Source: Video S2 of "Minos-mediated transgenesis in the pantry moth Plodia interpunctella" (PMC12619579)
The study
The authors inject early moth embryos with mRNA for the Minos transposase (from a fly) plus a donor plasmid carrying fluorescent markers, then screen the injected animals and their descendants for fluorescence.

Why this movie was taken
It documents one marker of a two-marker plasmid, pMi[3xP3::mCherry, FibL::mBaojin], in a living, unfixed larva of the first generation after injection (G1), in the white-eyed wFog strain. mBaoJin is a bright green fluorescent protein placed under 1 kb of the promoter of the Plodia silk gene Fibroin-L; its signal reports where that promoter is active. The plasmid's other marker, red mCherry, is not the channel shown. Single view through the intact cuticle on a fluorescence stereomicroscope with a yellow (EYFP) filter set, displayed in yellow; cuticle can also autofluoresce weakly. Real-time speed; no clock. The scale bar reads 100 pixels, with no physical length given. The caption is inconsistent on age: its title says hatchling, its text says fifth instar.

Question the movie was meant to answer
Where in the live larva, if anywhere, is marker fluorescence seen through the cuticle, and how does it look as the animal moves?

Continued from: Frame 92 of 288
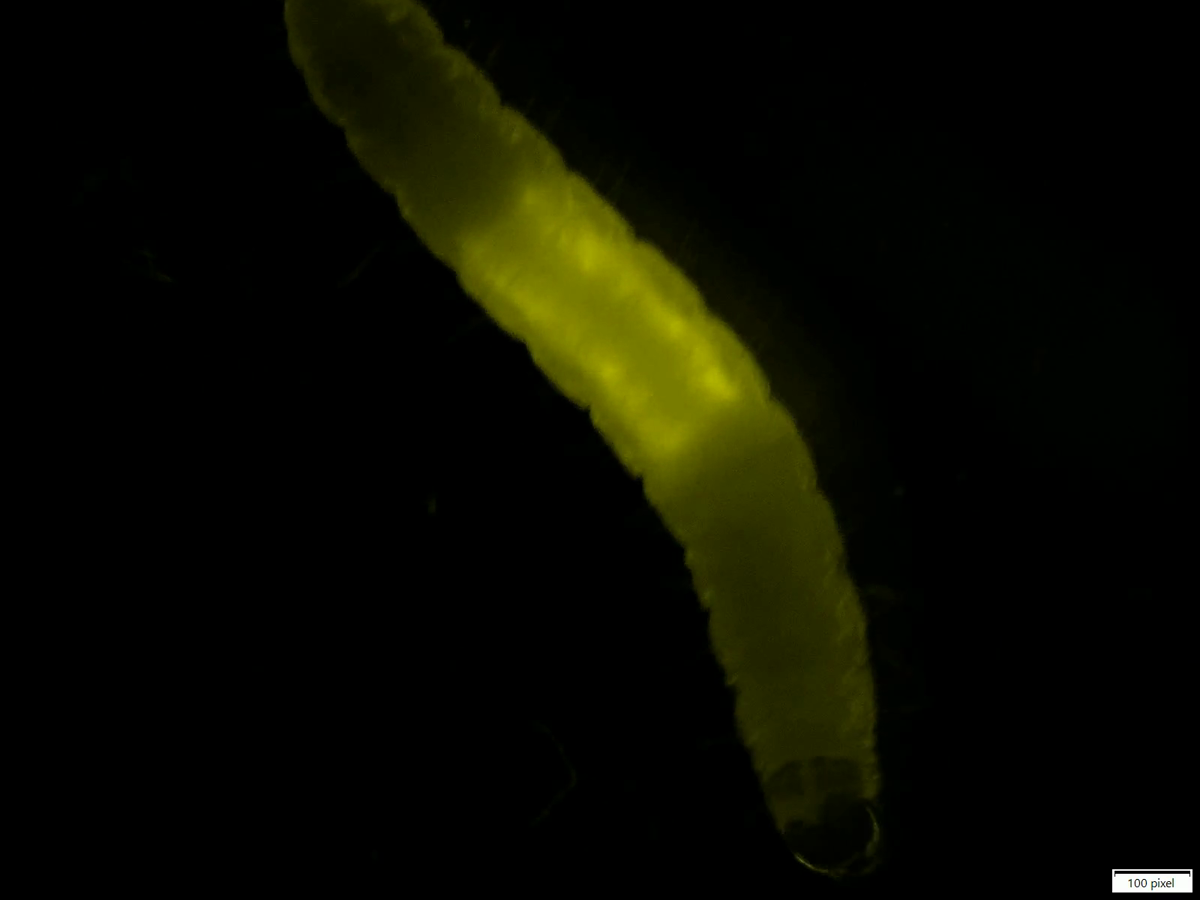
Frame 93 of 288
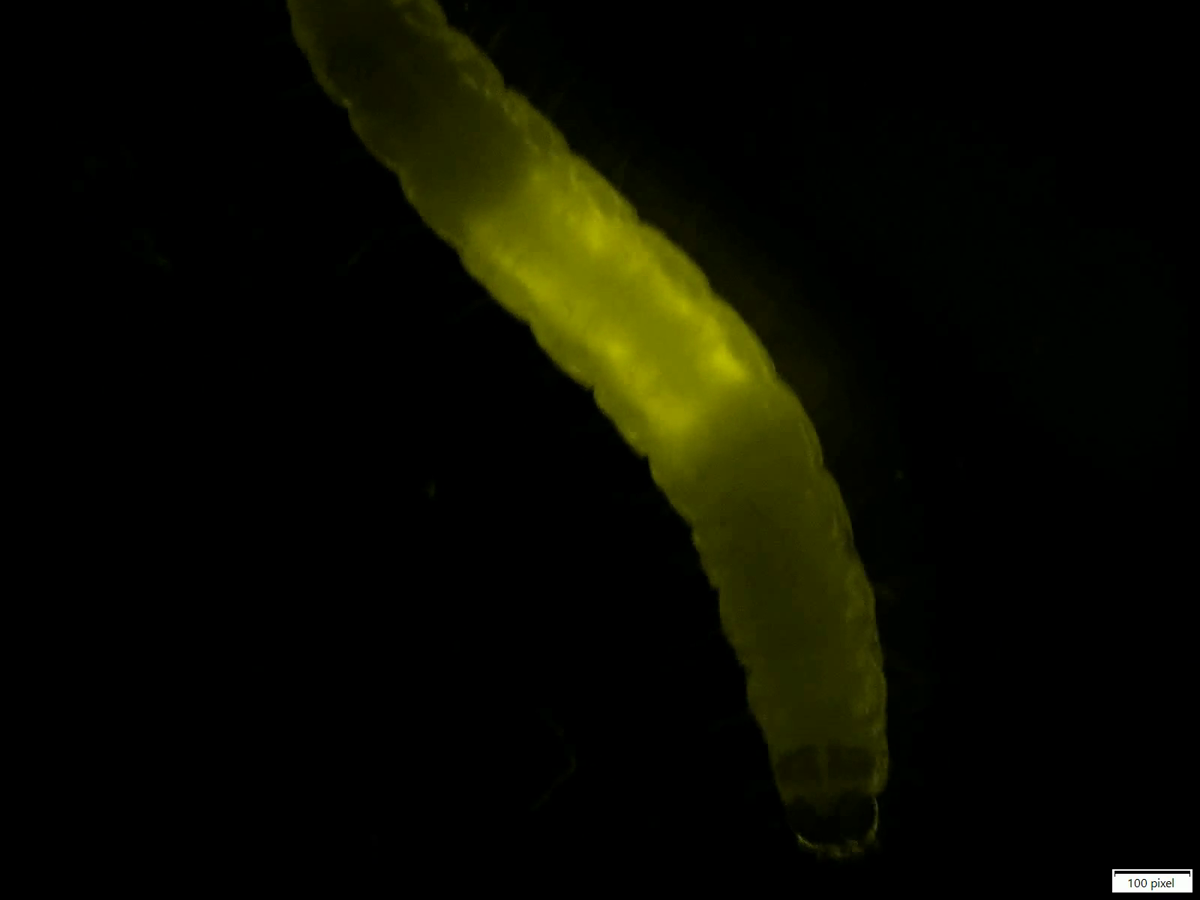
The larva stops its leftward swing almost as soon as it has begun and squares its head capsule up with the thorax. The paired shield plates sit evenly about their midline just behind the head, so the thorax is held nearly level. Against the debris, the trunk shifts only slightly toward its left flank, and much of the displacement is the field moving. There is no shortening from the rear, so this looks like a brief pause between sweeps.

The focus change partly reverses: fine cuticle folds on the flanks and the shield become crisper, while substrate debris fades. The mBaoJin patches stay comparatively diffuse, with the same paired layout and limits. Fluorescent tissue lying deeper than the cuticle would look like this, and dimmer flank lobes now separate the bands from the body edge. Both points argue against body-wall fluorescence and fit silk glands in the body cavity, though they do not exclude tissue beside the gut.

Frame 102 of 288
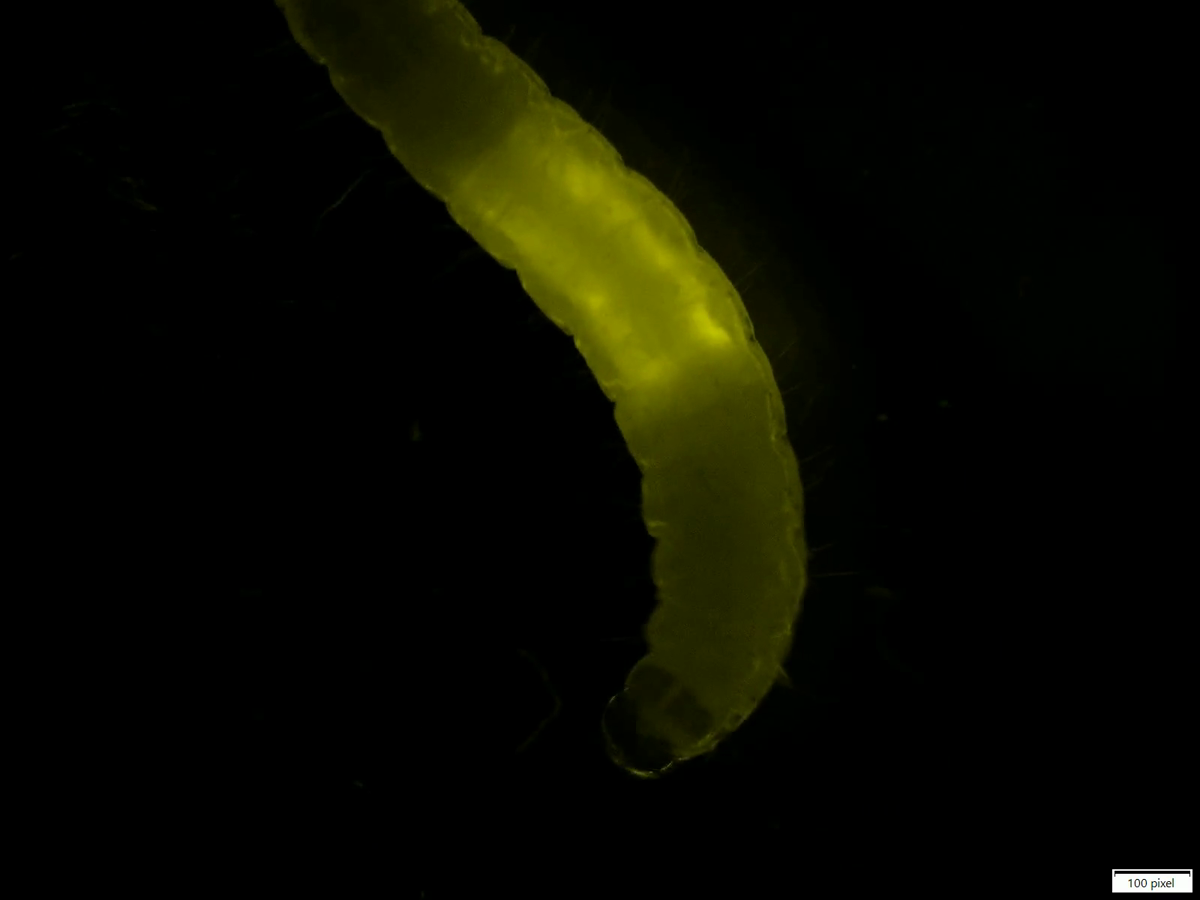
The larva ends its pause with another rightward sweep, supporting my reading of repeated exploration. The head and thorax hold straight at first, then begin to turn; the head flicks across fastest late in the sweep and ends as a tight hook, with the bend reaching back into the segments ahead of the glow. Right-side longitudinal muscles probably shorten from the thorax backward, creasing the inner flank while the outer side stretches smooth. Most of the mid-body displacement is the field moving. Against the debris, the trunk edges only slightly forward and no wave starts from the rear, so the prolegs probably still grip. No new thread is visible.

The two mBaoJin bands curve gently with the trunk, keeping their main patches and both limits. Flank cuticle and fine setae sharpen as focus changes, showing a clearer dim margin between the outer band and body edge. This strengthens an internal source, probably silk gland, while the curved front again shows no bright duct.

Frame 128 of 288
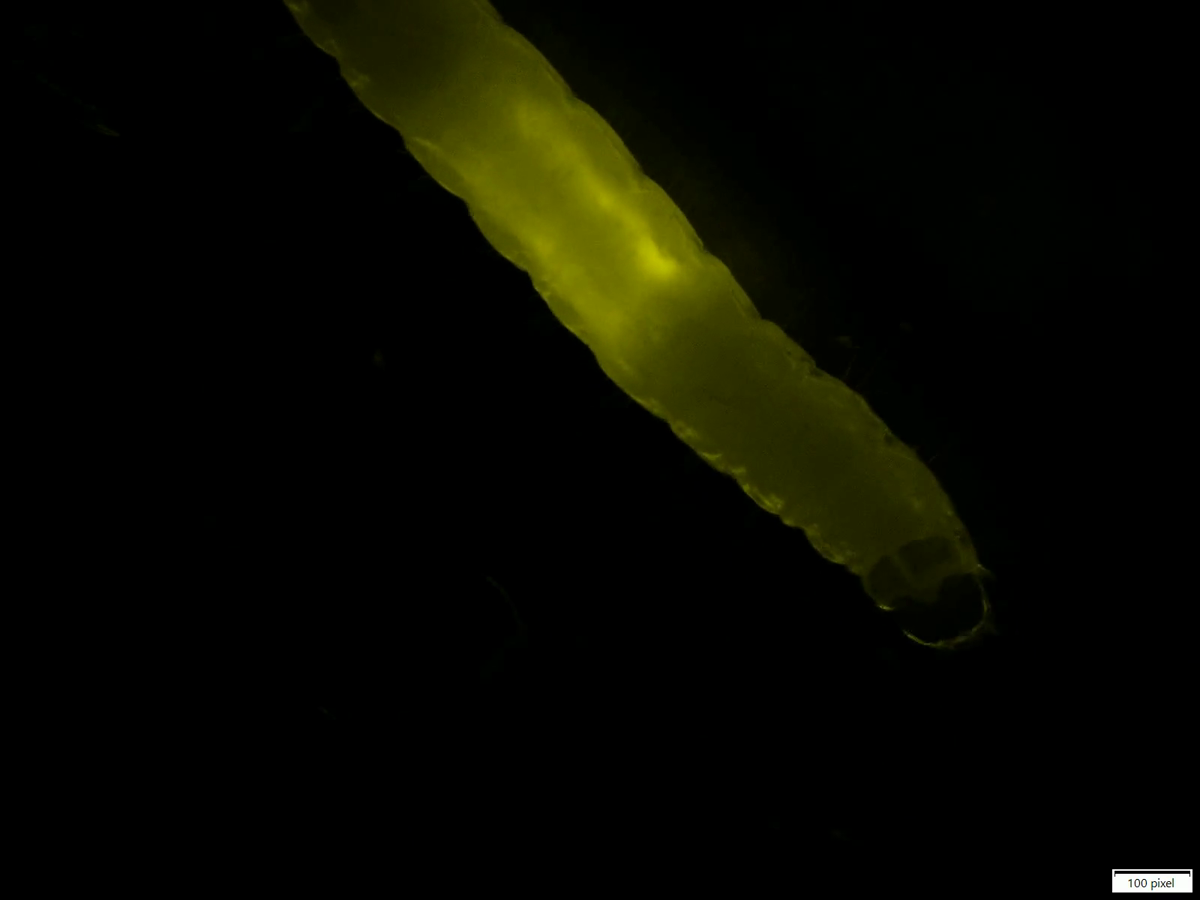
The larva casts across to the opposite side, again without taking a step. It uncurls from its rightward hook, whips its head and thorax leftward past the body axis, and holds a leftward curl. The bend then spreads back into the segments ahead of the glow, and the head reaches out before swinging back into line. Left-side longitudinal muscles probably shorten from the thorax backward, then relax as the right side takes over. This mirrors the earlier rightward turn, suggesting a repeated search pattern. Against the debris, the trunk straightens but barely advances, so the prolegs probably still hold. No new thread is visible.

By the end, the shield's midline lies nearer the right edge, so the thorax has probably rolled slightly. The left mBaoJin band now looks more continuous and the right one more diffuse, probably from roll and softer focus rather than changed expression. Both bands keep their place in the trunk, and the segments ahead show no bright duct whichever way they bend.

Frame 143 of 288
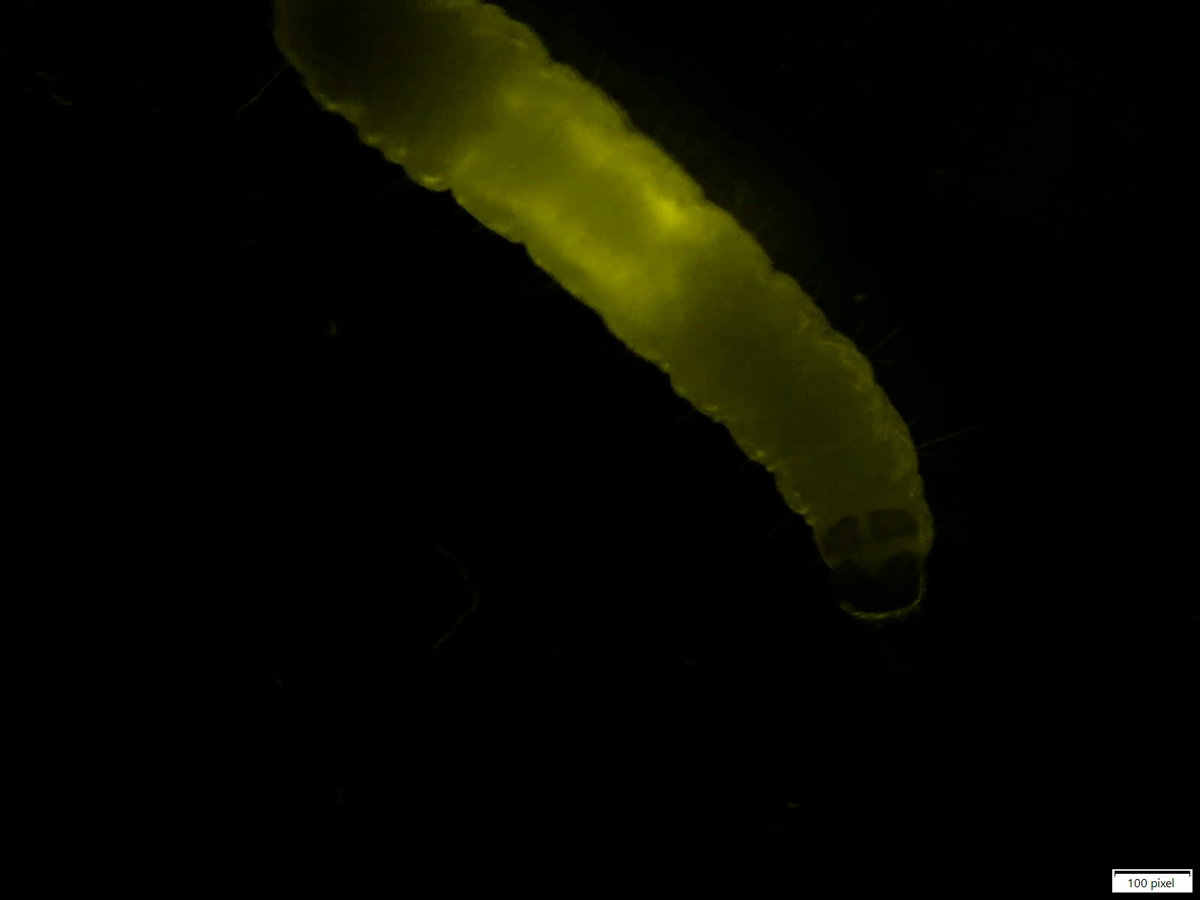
The larva ends its search sweeps and begins another forward step. The head and thorax first turn gently to its right, then stay nearly in place. Late in the interval, the hind segments are drawn forward quickly, creasing as they bunch up behind the glow. Shortening has just reached the mid-body, so the trunk thickens and bows outward on its left. As in the earlier step, longitudinal muscles probably contract in sequence from the rear, with the thoracic legs perhaps holding the front.

Before the wave arrives, the thorax levels, with the shield's midline near its centre again, and the right mBaoJin band becomes distinct beside the left. That recovery supports roll and focus, not expression, as the cause of the earlier asymmetry. The bands then shorten with their segments and blur while the shield and front setae stay crisp, probably because the stepping mid-body is lifted out of focus. The signal keeps both limits and no bright duct appears ahead, still favouring posterior silk gland.

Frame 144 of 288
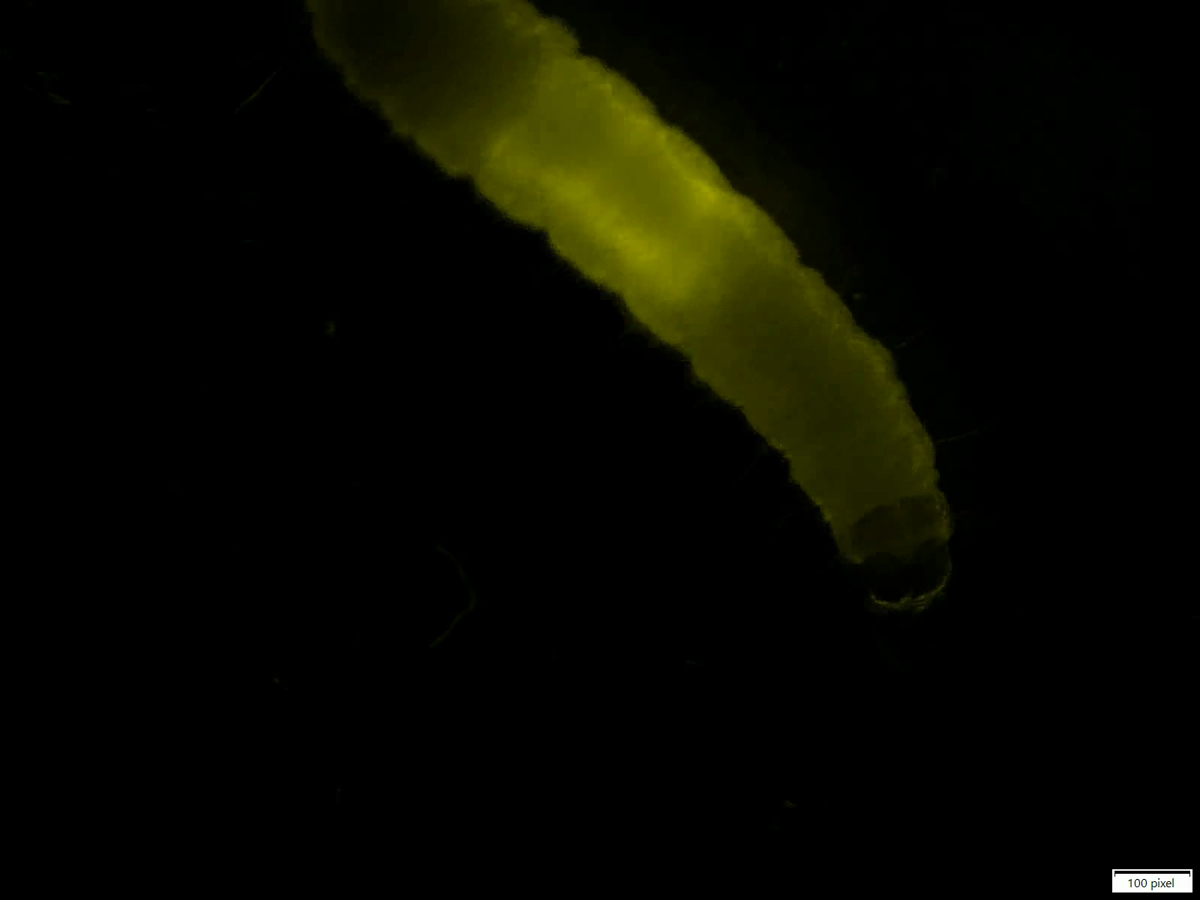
The larva lurches sideways toward its left in a single frame, partway through its forward step. Its head, front segments and glowing mid-body shift together by roughly a tenth of the body width while the substrate debris barely moves, so the animal itself moved, not the field. Matching folds keep their spacing, so there is no clear further shortening or advance of the crawling wave in this instant. Several prolegs may have released their grip as the wave passed, letting trunk muscles swing the body across, though the legs are out of sight.

Flank folds, setae and the shield's midline lose their crispness while the debris looks much the same, which suggests motion blur or lifting of the animal rather than a refocus. The left mBaoJin patch dims and lies slightly nearer its flank, while the right band stays distinct, perhaps with a small roll to the left. A change this fast cannot be promoter activity. Both bands keep their front limit, so the internal paired-gland reading stands, without new evidence against fluorescence beside the gut.

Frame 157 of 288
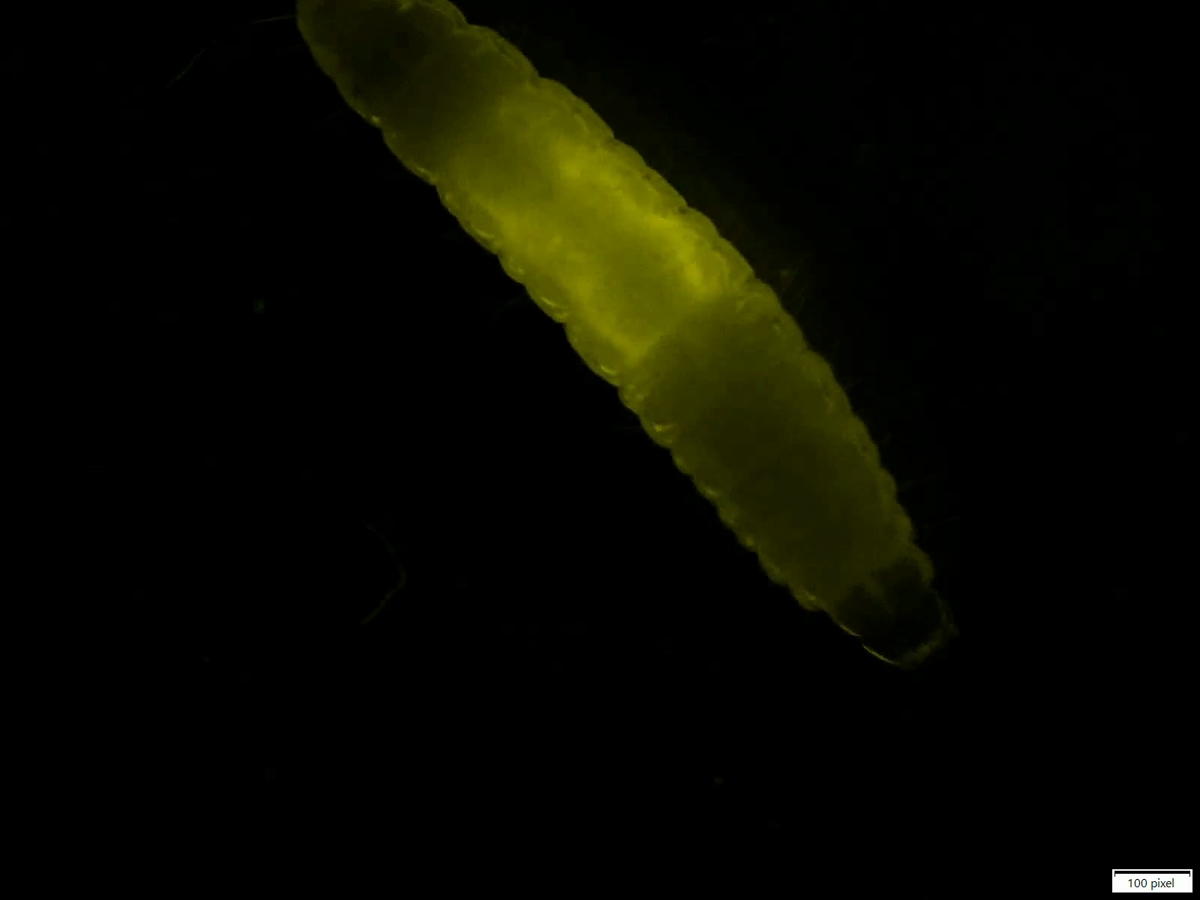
The larva completes its forward step, so the sideways lurch was probably part of the wave's passage. Shortening first widens the glowing mid-body, then moves into the dark segments ahead, and finally into the thorax. Against the debris, the head creeps forward while this happens, then advances fastest at the end as the front extends and the trunk's rightward bend eases. Muscle contraction passing from segment to segment probably displaces hemolymph forward, helping this last extension.

Blur travels with the swelling: the mid-body softens, then regains crisp flank folds as the dark segments blur, which supports each segment being lifted in turn rather than a whole-field refocus. The mBaoJin patches recover on both sides, including the left patch that had dimmed, so geometry explains that loss. As the dark segments swell, the front limit becomes a crisp arc and stays sharp afterwards. A body-wall fold probably sharpens the edge where fluorescent gland ends. No bright duct appears ahead.

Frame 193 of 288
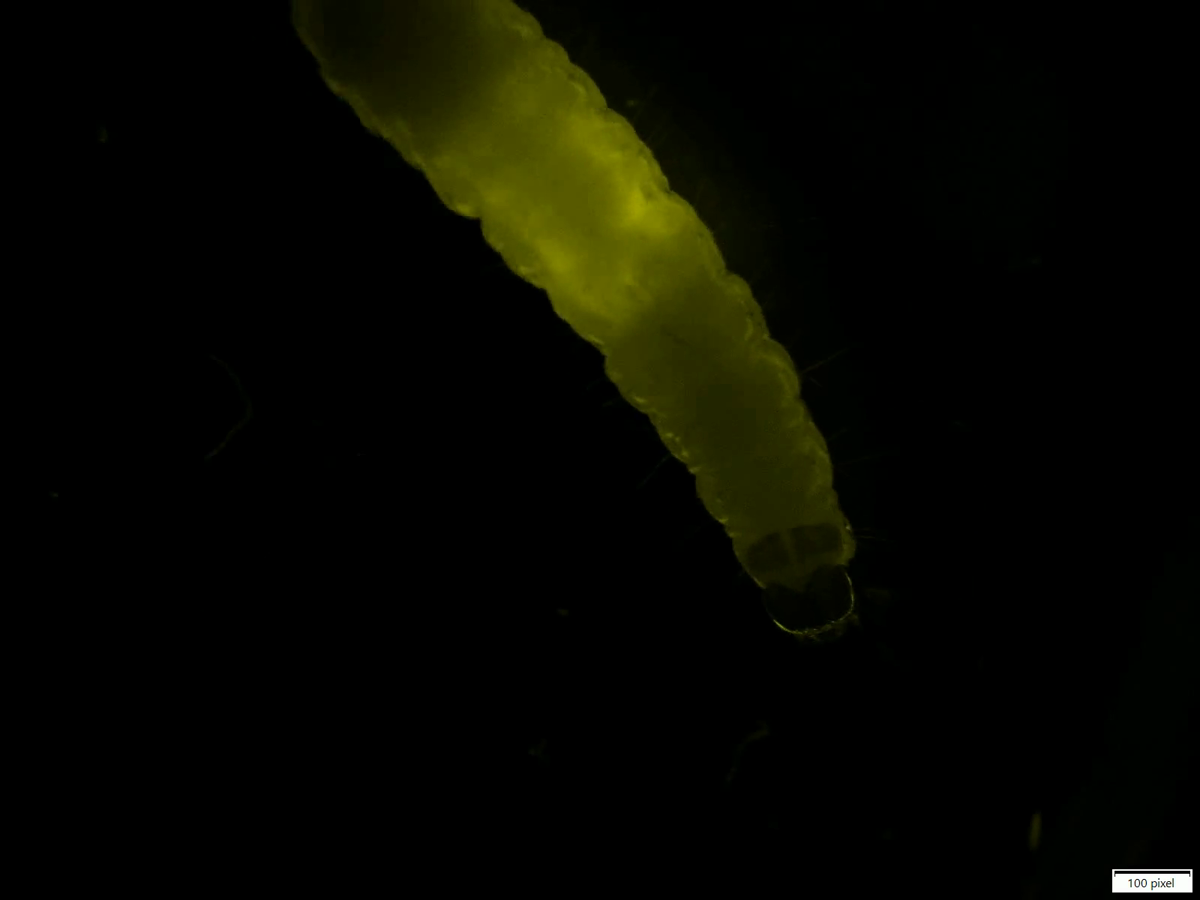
The larva finishes its step by stretching the front forward, then searches from side to side before starting another step. The head advances while bending right, sweeps left into a hook that it holds, then whips back right. Through the whip the glowing mid-body hardly moves against the debris, so the prolegs probably anchor it while flank muscles on the two sides alternate. At the end the mid-body quickly shortens, widens and creases with the head nearly in place, as expected when a new wave arrives from the rear, now out of view. No new thread is visible.

As the front stretched, the crisp arc at the signal's front limit softened into an uneven edge, with each mBaoJin band ending in a bright patch. This supports a body-wall fold sharpening the true end of paired glands. The right patch then fades while the left stays bright, probably through slight roll or organ movement. The new wave blurs both bands while the shield stays crisp, and the segments ahead still show no bright duct.

